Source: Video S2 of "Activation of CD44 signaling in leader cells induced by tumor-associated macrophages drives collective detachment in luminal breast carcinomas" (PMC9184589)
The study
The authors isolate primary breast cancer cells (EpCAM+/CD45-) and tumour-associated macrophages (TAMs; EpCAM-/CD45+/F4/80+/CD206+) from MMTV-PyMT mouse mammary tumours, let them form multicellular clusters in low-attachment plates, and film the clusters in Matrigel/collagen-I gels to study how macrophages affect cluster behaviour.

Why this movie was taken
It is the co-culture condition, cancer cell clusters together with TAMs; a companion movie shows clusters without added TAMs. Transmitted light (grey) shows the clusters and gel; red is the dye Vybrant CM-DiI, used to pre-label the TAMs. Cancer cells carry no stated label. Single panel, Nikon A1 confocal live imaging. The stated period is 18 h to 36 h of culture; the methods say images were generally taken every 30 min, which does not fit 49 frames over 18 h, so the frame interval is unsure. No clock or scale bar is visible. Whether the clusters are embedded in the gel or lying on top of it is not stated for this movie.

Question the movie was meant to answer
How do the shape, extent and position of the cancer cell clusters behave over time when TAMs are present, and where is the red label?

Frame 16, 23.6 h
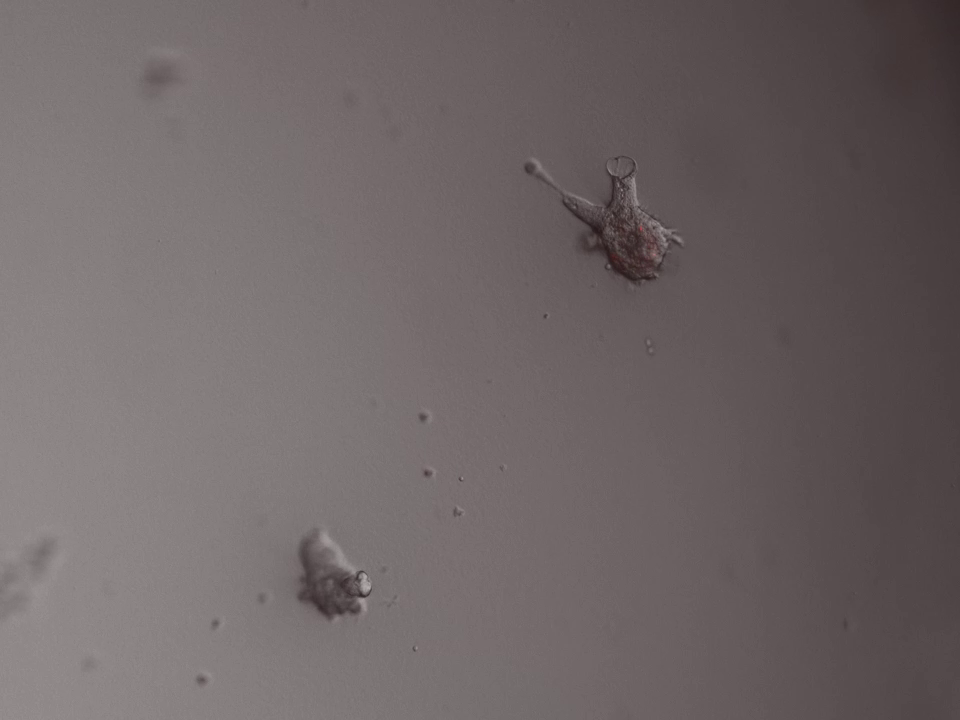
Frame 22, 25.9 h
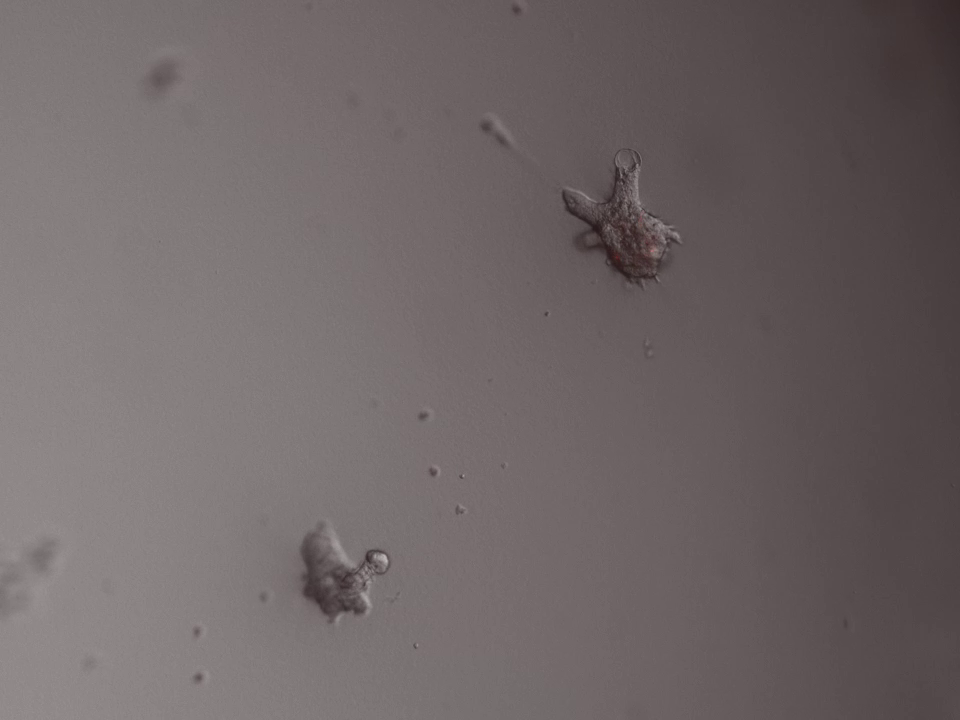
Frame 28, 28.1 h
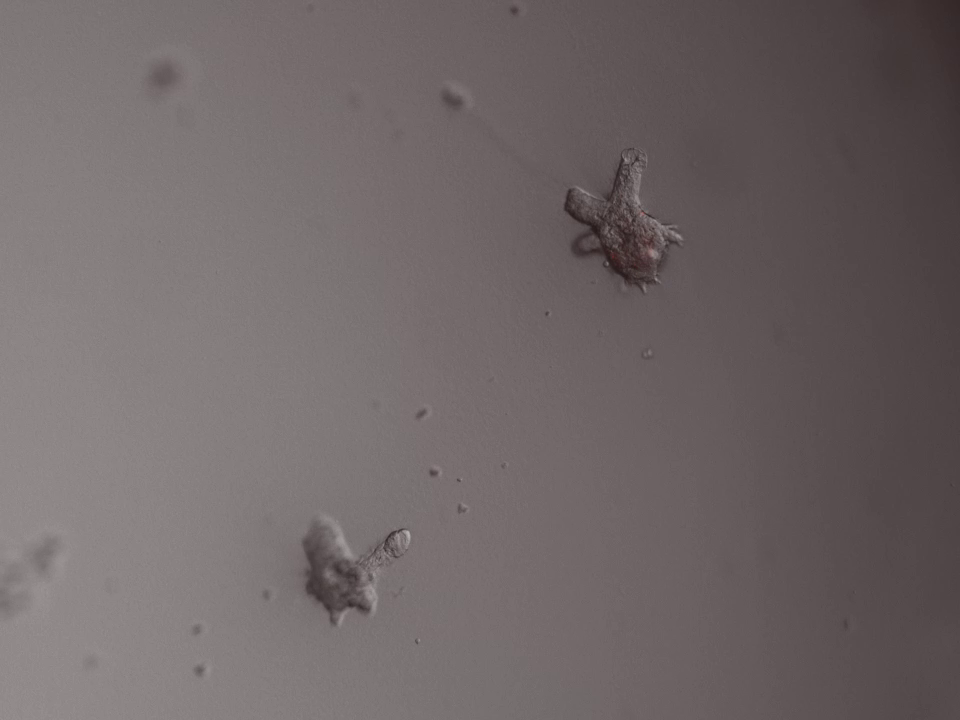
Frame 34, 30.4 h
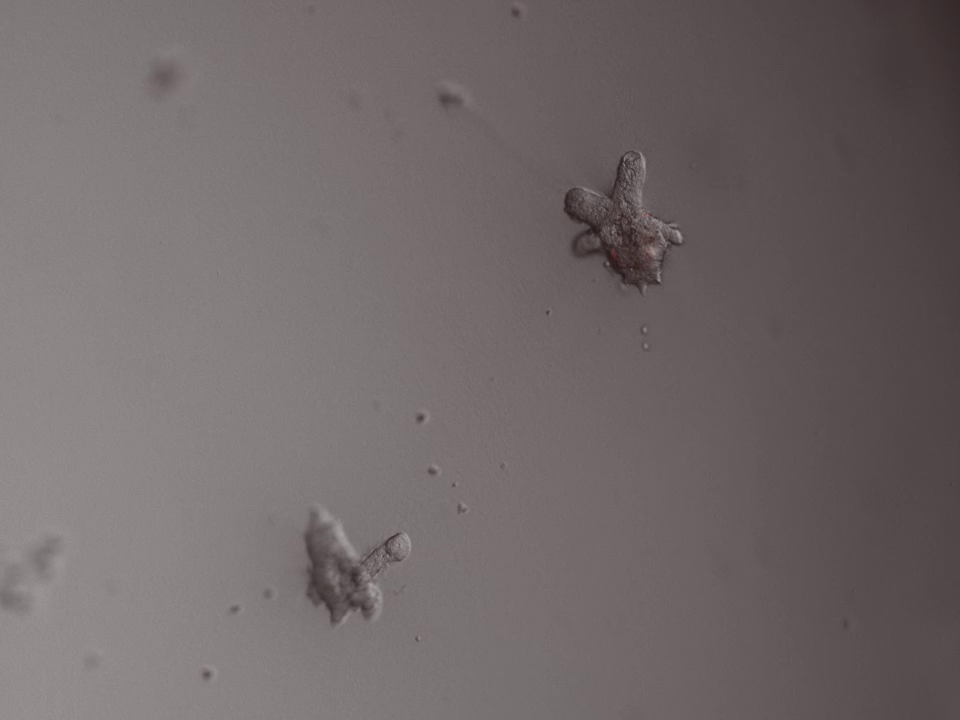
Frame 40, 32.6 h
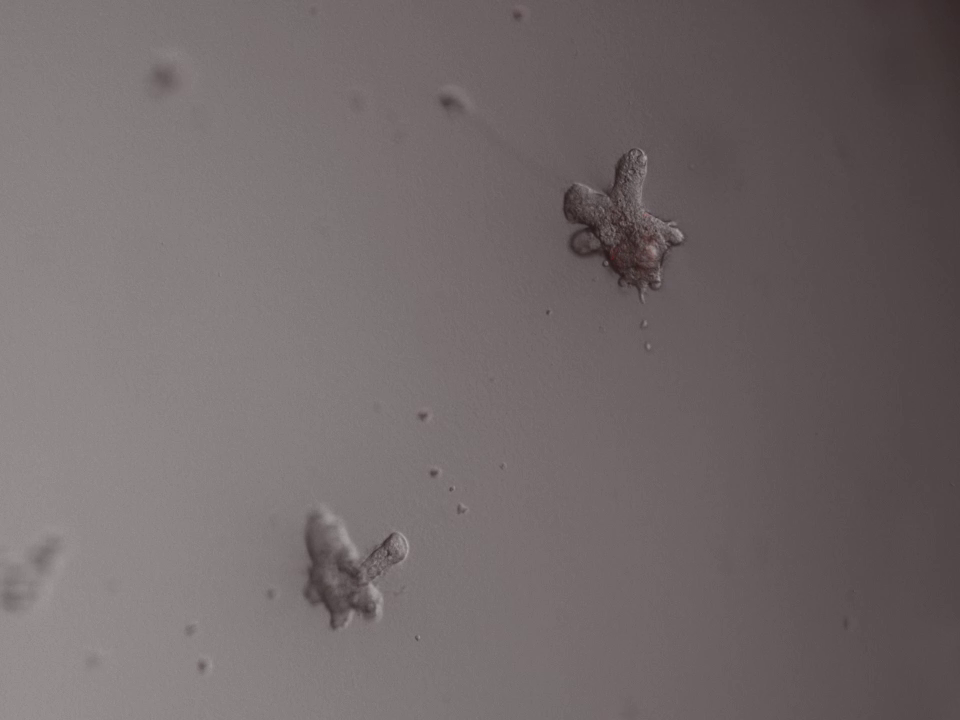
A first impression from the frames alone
Leader accelerates as its connection thins, then stalls on a faint straight track that lasts about 10 h. The tip advances slowly until about 25.1 h, then about three times faster just as the link becomes a faint thread. It is nearly still by about 28 h and shows only small shape changes until about 36 h. A straight faint line joins it to the strand throughout. Retraction fibres usually break or retract sooner, so a line this durable could be aligned or cleared collagen, or a membrane bridge still holding the leader (inference). The stall before complete visible separation makes a tether worth testing as a brake.

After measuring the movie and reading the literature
Breakaway tumour cell body leaves a lasting line
In one event, a small body pulls away from a breast-tumour cluster, speeds up as its connecting thread gives way, then stops, and a faint line of unproven nature, perhaps a path in the gel, stays visible between them for 10 hours.

The decisive tests could not be run: the movie has no collagen, membrane or actin signal, no depth series and no cutting experiment. What the line is made of and why the leader stops are therefore untested, and everything below rests on one event, in 1 of 2 in-focus clusters.

A small body at the tip of an invading strand pulls away, speeds up and stops. Its tip advances about 2.75 px per frame to frame 15, 6.4 in frames 16-20, 19 in the single step 20-21, 11.4 on average over 20-27, and 0.29 over 29-49. The speed-up starts before the link fails. Drift is small. The body leaves the focal plane as it runs, and later slips back 12 px and re-extends. It carries no detectable red label.

The 'line throughout' is a thinning thread followed by a faint band. At one fixed place the thread fades over frames 18-21, and a line then darkens again by frame 23 and lasts to the end, about 10 h. The band is 9-12 px wide, with contrast near -2.3 to -3.0 grey levels; nothing was there in frames 1 and 7.

I favour remodelled gel as the main content of the band (about 55%), because it does not keep thinning while the leader moves a further 60 px. Several measurements go against this. The far end of the band shifts sideways with the leader, against background drift, and the band lies 1.5-2 px off the leader's earlier edge. It darkens late. In movie S4, straight lines between two bodies are visible, but the alignment measurement was negative. A membrane bridge remains possible (about 30%).

A tether acting as a brake is unlikely but not excluded (about 12%). The fastest step comes as the thread fails, and the band does not change in contrast at the stall. One other measured tip of the same cluster, without a thread, also stops, though 3-4 frames earlier and with a shrinking bulb. Frame spacing is uncertain.

None of the three companion culture movies repeats the detachment. The source paper pictures the body and line in Fig. 2B at 36 h; the passages read do not discuss the line, the speed or the stall. Supplementary Fig. S1 was read only as a legend. The nearest paper opened shows collagen cages that outlast collapsed mammary branches and are visible in bright field. What is left is a single unlabelled example of a known kind.

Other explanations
On the line (with the 55% above): persisting membrane bridge or retraction fibre, about 30%. For: it follows a cell process, reaches both ends, its far end shifts with the leader, and the thread thins progressively at first. Against: no further thinning over ~60 px of extension; 10 h without visible break. Other optical cause, such as one thread leaving the focal plane, about 15%. For: leader edge gradient halves. Against: the line fades right beside a still sharp strand tip.
On the stall (separate question, cause not shown): tether as brake, about 12%. For: the link with the leader cannot be excluded. Against: the fastest step comes as the thread fails; band contrast does not change at the stall; 1 of 1 other measured tip of the same cluster, with no thread, also stops (top edge y 184 to 142 by f25, then 142-150). Limits of that control: it stops 3-4 frames earlier than the leader, it carries a vesicle-like bulb that shrinks, and it is in the same cluster. The lower cluster's strand looks nearly still from 28 to 34 h by eye only; its tracking was clipped by the box.
On the speed-up: uneven frame spacing, about 10%. For: steps at f15-16 and f20-21; stated 30 min does not fit 49 frames; the lower cluster changes most at f20-22 and its strand jumps at f18-19. Against: upper cluster area grows smoothly (8075 at f1, 10006 at f26, 12096 at f49).
Drift or background pattern as the main cause: excluded (line absent at f1 and f7; small drift).

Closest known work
Nearest: PMC8115695 (opened in passages): human mammary organoid branches remodel collagen plastically; the collagen cage keeps its structure after the branch collapses and is visible in bright field; alignment persists after cytochalasin D. Same: a durable bright-field trace of mammary invasion in collagen. Differs: whole branches over days, matrix identified there but not here. Left as new: only one unlabelled example of thread thinning, fast step and stall with a lasting line.
PMC4499882 (opened): mammary cohorts align collagen over ~100 um ahead of the front, and cites leader cells leaving proteolytic microtracks behind. Differs: no detachment sequence in the passages read.
PMC12410839 (opened): single cells rupture from strands in microchannels, with high-motility leaders in the model. Differs: preset channels, no lasting line in the passages read.
PMC6863396 (opened): rapid rear retraction in 3D matrix. Differs: single cells.
PMC8616115 (leading-cell detachment) and PMC5674152 (retraction fibres eventually break): abstracts in search only, not opened.

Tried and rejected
Whole-frame phase correlation for drift: dominated by growing clusters. Debris templates: most lost; only the blurred spot was stable. S4 structure-tensor coherence: negative; local angle turns from 83 to 43 degrees but focus changes too. Lower-strand tip tracking: clipped by its box, not used. First leader mask clipped at y=90, replaced in a check. Dropped on re-checking: that the thread collapses within one or two frames (a check shows progressive thinning f18-21), that the band is unaffected by the leader, and that separate tips stop and restart in step. S5-S12 not opened (intravital or fixed tissue).

